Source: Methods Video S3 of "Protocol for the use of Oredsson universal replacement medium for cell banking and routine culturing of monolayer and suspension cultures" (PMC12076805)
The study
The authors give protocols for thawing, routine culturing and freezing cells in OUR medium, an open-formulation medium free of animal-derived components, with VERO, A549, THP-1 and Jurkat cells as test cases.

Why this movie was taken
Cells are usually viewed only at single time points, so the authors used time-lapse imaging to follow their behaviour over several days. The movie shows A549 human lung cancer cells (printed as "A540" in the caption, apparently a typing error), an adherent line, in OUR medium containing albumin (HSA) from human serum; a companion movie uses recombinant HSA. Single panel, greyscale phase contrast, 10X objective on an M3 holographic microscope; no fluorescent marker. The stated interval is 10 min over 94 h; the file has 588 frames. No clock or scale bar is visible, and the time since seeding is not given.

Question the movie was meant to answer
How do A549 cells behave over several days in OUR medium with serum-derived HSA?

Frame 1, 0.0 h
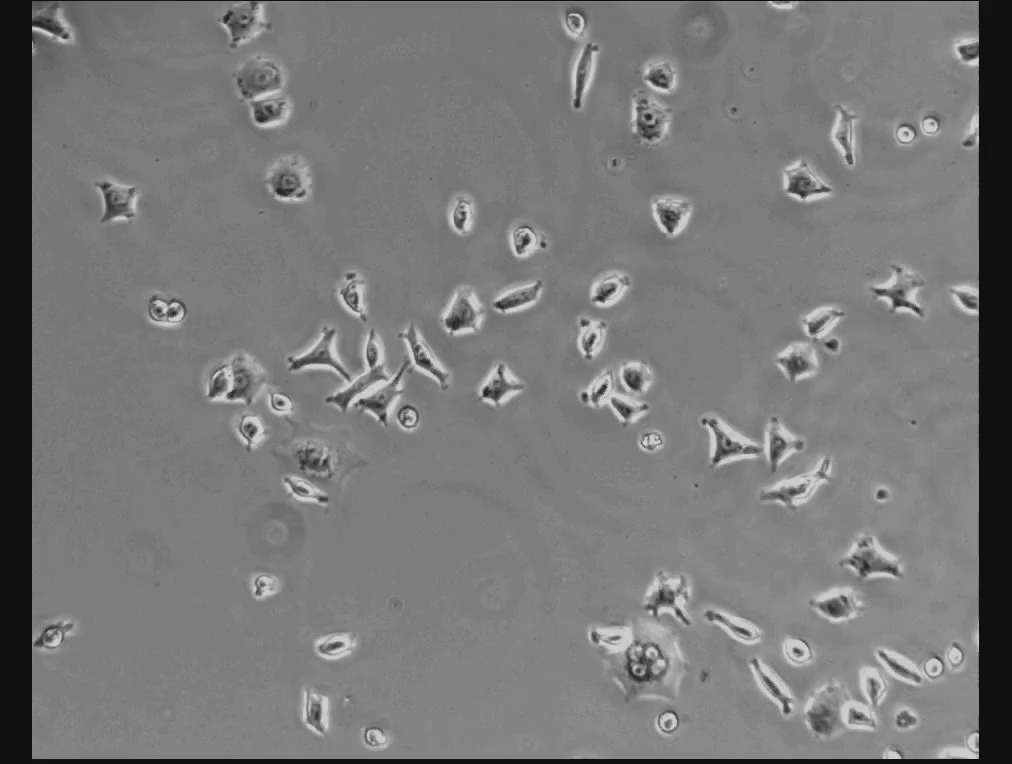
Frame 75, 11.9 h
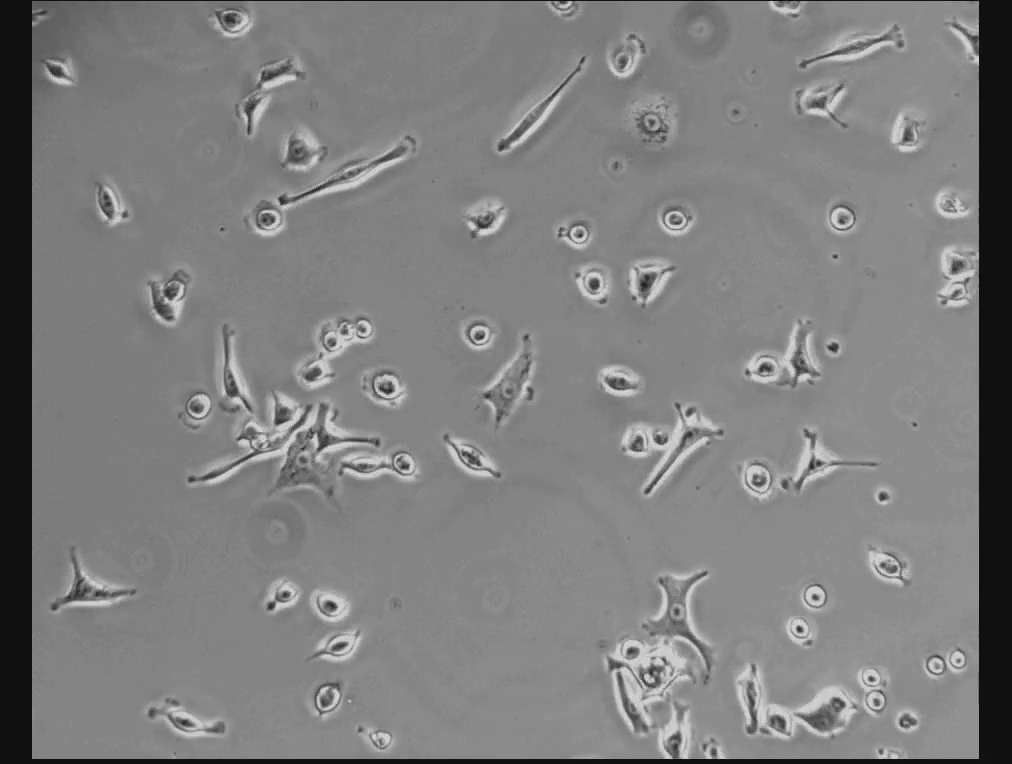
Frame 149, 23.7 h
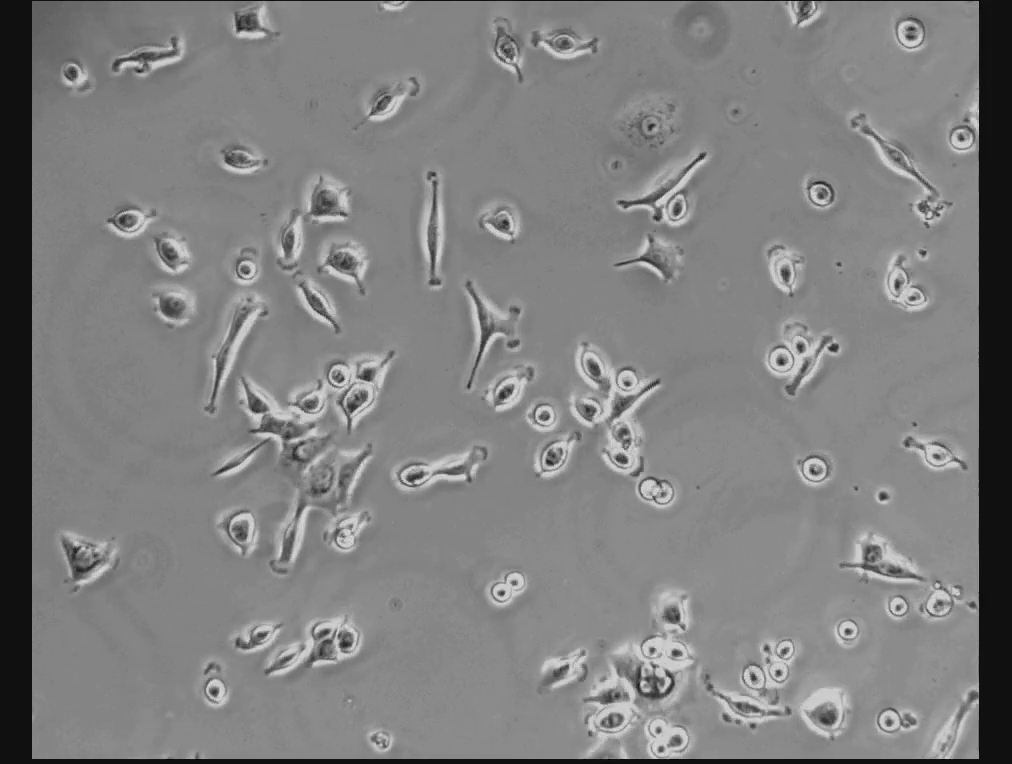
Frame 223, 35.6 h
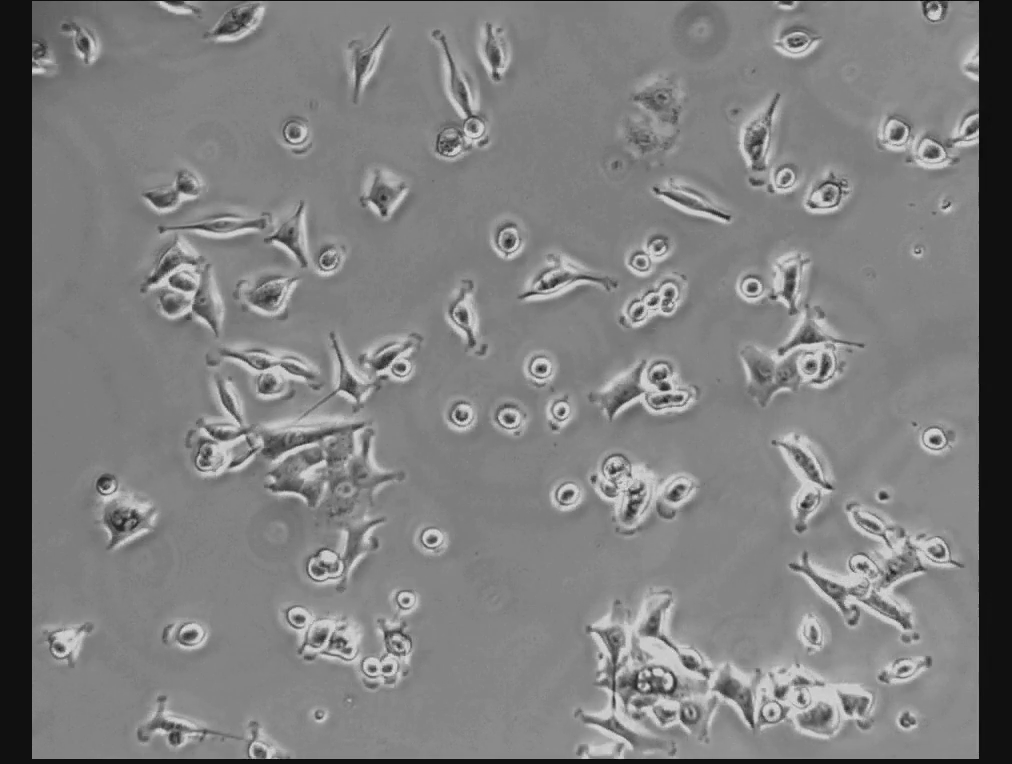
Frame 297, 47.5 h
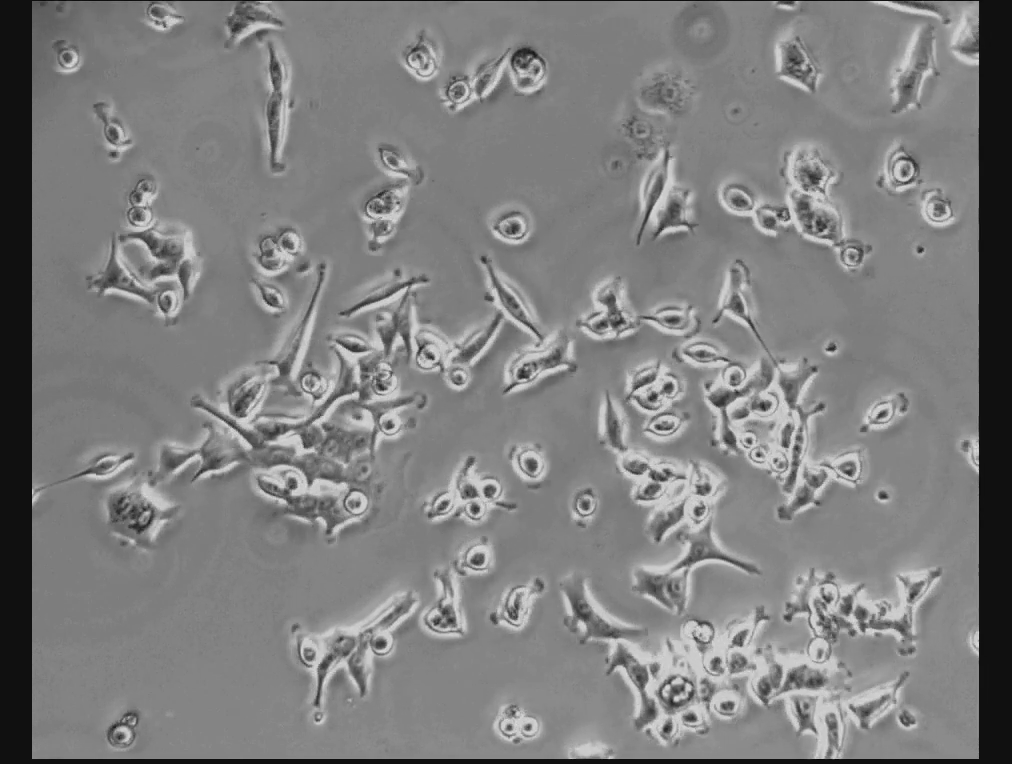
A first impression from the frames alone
Two sister cells overlap for many hours, and one later appears to lie inside the other. Seen: a cell cleaved at about 19.9 h. Its two round daughters did not spread, and they overlapped repeatedly at 21.3, 23.7, 24.1, 26.8 and 29.5 h. At 32.1 h an elongated cell carries a sharp circle in its middle, and at 33.5 h the pair looked like one cell enclosing a round body; between these it was two cells again at 31.0 h. Established: entosis, in which one live cell enters another, is favoured by weak matrix adhesion and can follow mitotic rounding in other epithelial cells. Inference: this could be attempted sister engulfment with escape, which would be unusual because parentage, position and timing are all visible on open substrate. Simple overlap in projection remains the most likely reading.

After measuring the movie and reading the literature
A crawling cancer cell carries its rounded sister
In one pair of lung cancer sister cells, both stayed round and tumbled over each other for almost five hours, then one crawled for about nine hours with its still-round sister stuck to it, which at times looks like one cell inside the other but is most likely overlap.

What cannot be tested comes first: the file is 10X phase contrast without height data or labels, so 'above' and 'inside' cannot be separated directly, and everything here concerns one pair.

The observation is real. A round A549 cell becomes two overlapping discs at frame 125. For 4.7 h neither daughter spreads, and they tumble over each other. Their joint footprint dips twice and recovers: to 647 px at frame 132, then 1015 px one frame later, and to 876 px at 144, then 1130 px at 148. One control doublet stays between 920 and 1127 px over frames 147-180. All frames are distinct, so splicing does not explain it.

From frames 155-157 one sister spreads and crawls. The other stays a disc and travels with it for about 8.6 h. In 14 of 14 sampled frames from 163 to 201 the disc has a radius of 10-11.5 px and 83-100% of its rim, whether beside or over the sister; it keeps changing side. The 'circle in an elongated cell' at frame 201 is part of this ride. Overlap is sufficient for it. Against me, the rim darkens as the disc overlaps, most at 209-211.

Frames 209-221 are harder. The pair shares one outline, then shows an inner ring with an outer crescent, as a cup would. By frame 224 there are two spread bodies with separate nuclei. Neighbours touch the pair from 214, so I hold that these are the sisters at only about 0.75. A shared outline can open again, but I saw this in only 1 of 3 other doublets; the other two were unresolved. I give cupping or enclosure about 0.15.

Carrying was seen in 1 of 5 doublets followed by eye, and in neither of two other movies, one barely sampled. An automatic count failed. Weak attachment, adhesion between sisters, or a lasting bridge are inferences; none was tested.

The source paper captions the movie and plots growth curves; it does not describe this. The nearest paper opened, PMC5505699, already shows daughters engulfing each other after mitosis, with proof of internalisation, and detached cells resting on adherent ones. PMC5624876 shows exit from a host.

Engulfment is thus not supported for most of the interval and undecided at the end; the first reader's own preferred reading, overlap, stands. What is left is a single clear episode of a spread sister carrying her round sister, a modest variant of known behaviour.

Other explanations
1. Sister entosis or cupping with escape (about 0.15, frames 209-224 only). For: ring with crescent, darkest rim, recent mitosis; daughters engulfing each other is published (PMC5505699). Against: no vacuole seen, and opening after about 1.9 h, whereas MCF7 stages last about 1, 7, 3, 3 and >24 h (PMC5624876). For 125-208 it is about 0.03: overlap reverses in one frame.
2. Refusion or failed abscission, binucleate cell (about 0.12, frames 212-223). For: one smooth outline with two dark bodies; 2 of 3 other shared-outline doublets were not seen to open. Against: two bodies from 224, if they are the sisters. A persistent bridge that keeps the pair together is compatible with the main reading and is untested.
3. Dying sister stuck to a live one (about 0.05). Against: no blebbing or fragmentation, radius nearly constant. Death was not measured with any marker.
4. Image artefact or splice (<0.02). Against: all frames distinct; neighbours stay sharp when the pair darkens at 129-132.
5. Swap with another doublet (<0.03 before 212). A second doublet near (500,585) is present, but this pair was followed frame by frame. After 214 a mix-up is a real possibility (about 0.25).

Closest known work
NEAREST: PMC5505699 (opened; mitosis-driven entosis). Same: live imaging of daughters entering each other or a neighbour during or shortly after mitosis; also detached cells laid on a monolayer persist there and rarely enter. Differs: internalisation proved by confocal and CLEM, most inner cells die; neither is shown here. The searched passages did not mention A549. LEFT AS NEW: one A549 pair in which a spread sister carries her round sister for about 8.6 h; enclosure is unproved.
PMC5624876 (opened): adherent A431 and MCF7 entosis; 4 of 13 inner cells exited. Differs: vacuole stages lasting hours, not sisters.
PMC4949487 (opened): adhesion affects daughter height and spindle tilt. Differs: mean tilt below 10 degrees, no carrying.
PMC10313884 (opened): same microscope and medium family; no sister stacking in the passages read.
PMC7563411 (not opened, search entry only): review of inner cells leaving hosts.

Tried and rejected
First segmentation failed: the black border made hole-filling merge the image, giving no objects; fixed by cropping. It lost the pair at 149-151, 190-192 and 204-211, and after 212 merged with neighbours (areas >3000 px), so those areas are not used. An automatic search for new doublets gave 43 hits; 9 of 9 inspected, chosen mostly because their footprint dipped, were single cells, so there is no automatic frequency and no valid negative. A neighbour near (605,455) also shows ring and crescent figures at 168-222; parentage untraced, not counted. A round-on-spread cell in mmc5 (140-160) was not a traced sister. My earlier wording that the rim does not change is withdrawn: its grey level falls with overlap.

